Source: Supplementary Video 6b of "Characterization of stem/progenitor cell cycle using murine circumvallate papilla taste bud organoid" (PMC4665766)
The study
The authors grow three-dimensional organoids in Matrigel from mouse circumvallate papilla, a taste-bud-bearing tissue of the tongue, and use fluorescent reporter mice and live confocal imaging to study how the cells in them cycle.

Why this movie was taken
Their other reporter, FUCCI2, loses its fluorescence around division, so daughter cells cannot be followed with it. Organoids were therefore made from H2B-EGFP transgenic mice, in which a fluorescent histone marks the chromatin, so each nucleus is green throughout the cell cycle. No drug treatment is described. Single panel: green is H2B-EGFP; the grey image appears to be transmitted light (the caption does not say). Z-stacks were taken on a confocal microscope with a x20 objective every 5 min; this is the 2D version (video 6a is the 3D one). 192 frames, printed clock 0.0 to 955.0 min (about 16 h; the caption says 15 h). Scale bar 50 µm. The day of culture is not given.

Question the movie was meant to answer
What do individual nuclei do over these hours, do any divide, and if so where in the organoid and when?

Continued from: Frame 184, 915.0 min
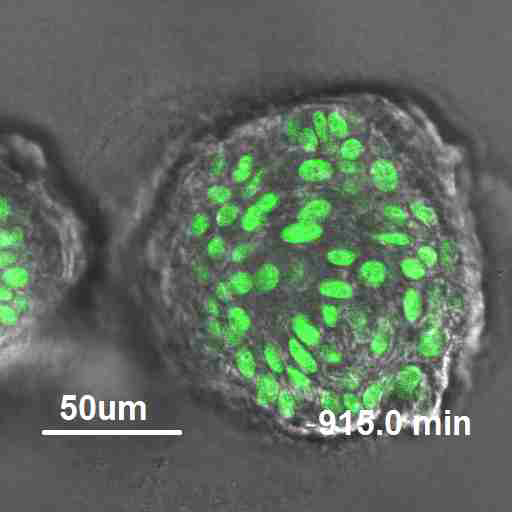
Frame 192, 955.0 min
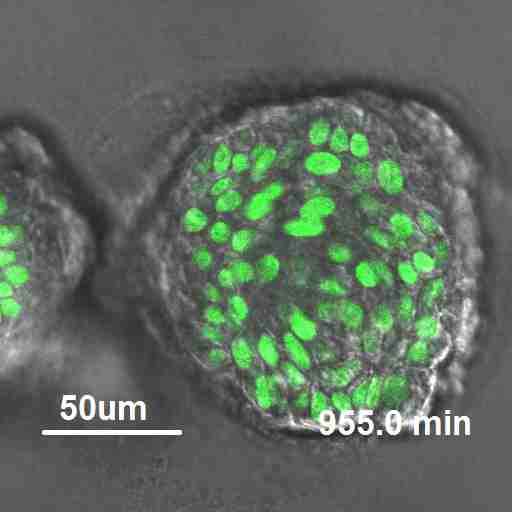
The upper-left outer cell divides, supporting the earlier suggestion that it was entering M phase. Its chromatin becomes a lobed, spiky cluster at 920-925 min, as in prometaphase, and by 930 a small dense bar lies there with a second narrow mass about 8 µm away. The second overlaps a neighbour in this section, but the companion 3D view shows two separate, equally compact masses at 930 min, so they are very probably sisters. The first broadens into a small rounded nucleus by 950-955, consistent with decondensation in early G1. No plate was caught.

The elongated inner nuclei stay undivided. Left-flank nuclei climb another 2-5 µm and upper ones move about 3 µm toward the right flank, a further turn of about 4°, while several nuclei right of the core fade without condensing, consistent with tilt.

Over 16 hours, all convincing or probable divisions in this section occurred in the outer layer, on the right flank as well as the upper and left sides, and not in synchrony. That supports a proliferative rim around inner cells that are probably differentiating, although cells outside this section could differ.

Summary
This circumvallate papilla organoid behaves like an inside-out stratified epithelium. Compact nuclei pack the outer layer facing the Matrigel, while longer, more widely spaced nuclei curve around the core and are probably differentiating. Stained lingual organoids have the same plan, with K5/K14-positive and Ki67-positive cells at the periphery and a keratinised centre [PMC4783902]. In this section an outer left-flank cell very probably divides first, at 160-185 min. An upper-left cell splits at 370-380, and a left-flank cell condenses at 380-385 and very probably divides by 395. An upper-rim cell gives the clearest sequence: mottling at 405, a plate at 415-420, sisters at 425 and rounded daughters by 440-450. A right-flank cell divides at 475-495, an upper-left one at 525-545 mostly out of plane, and two more at 855-885 and 915-935. No inner nucleus visibly divides and no cell convincingly fragments. The ball of nuclei stays about 105-112 µm across. The organoid also turns as one body: about 9° one way between 65 and 250 min, then about 40° the opposite way from roughly 300 min to the end, with a pause near 565-735 and some tilt or rolling.

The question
Largely answered for this plane. Cells divide: the upper-rim, upper-left (370-380) and right-flank events are clear; those at 160-185, 380-395, 525-545, 855-885 and 915-935 are very probable, several only because the companion 3D view shows the sister that this section misses. Two further upper-left divisions, at about 290 and 325 min, only brush the plane. All lie in the outer layer, on the left, upper and right sides, and are not in synchrony. The 3D view shows at least eight more separating pairs elsewhere, including about 140 min, so quiet stretches here are partly sampling; depth cannot be read from it, so divisions among deeper cells are not excluded. Where the sequence is visible, condensed chromatin to separated sisters takes roughly 10-25 minutes. Cycle length and daughter fate are not given, because no cell is followed from one division to the next.

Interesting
1. The organoid turns a few degrees per hour, inner nuclei turn with outer ones, and the direction reverses between about 250 and 385 min. Kidney epithelial cysts in Matrigel can also rotate collectively [PMC12714399]. Crawling outer cells would explain a reversal more easily than one-way gel relaxation, but the cause is not shown. Track nuclei in 3D with beads in the Matrigel, and inhibit integrins, Rac or myosin.

2. The upper-rim and right-flank sisters separated mainly along the rim, and the late left-flank daughters lay that way too, while the upper-left pair at 380 separated obliquely. Spindle orientation might balance outer-layer renewal against inward supply. This is tentative from so few cells. Image spindles and basement membrane in 3D, then follow daughters with a lineage label.

3. One very bright, compact body at the lower-right margin persists throughout the 3D view without dividing. It could be a pyknotic cell held in or on the organoid, or simply a strong expresser. A caspase or membrane-permeability dye would tell, and would show whether cell loss offsets the many divisions in an organoid that does not visibly widen.

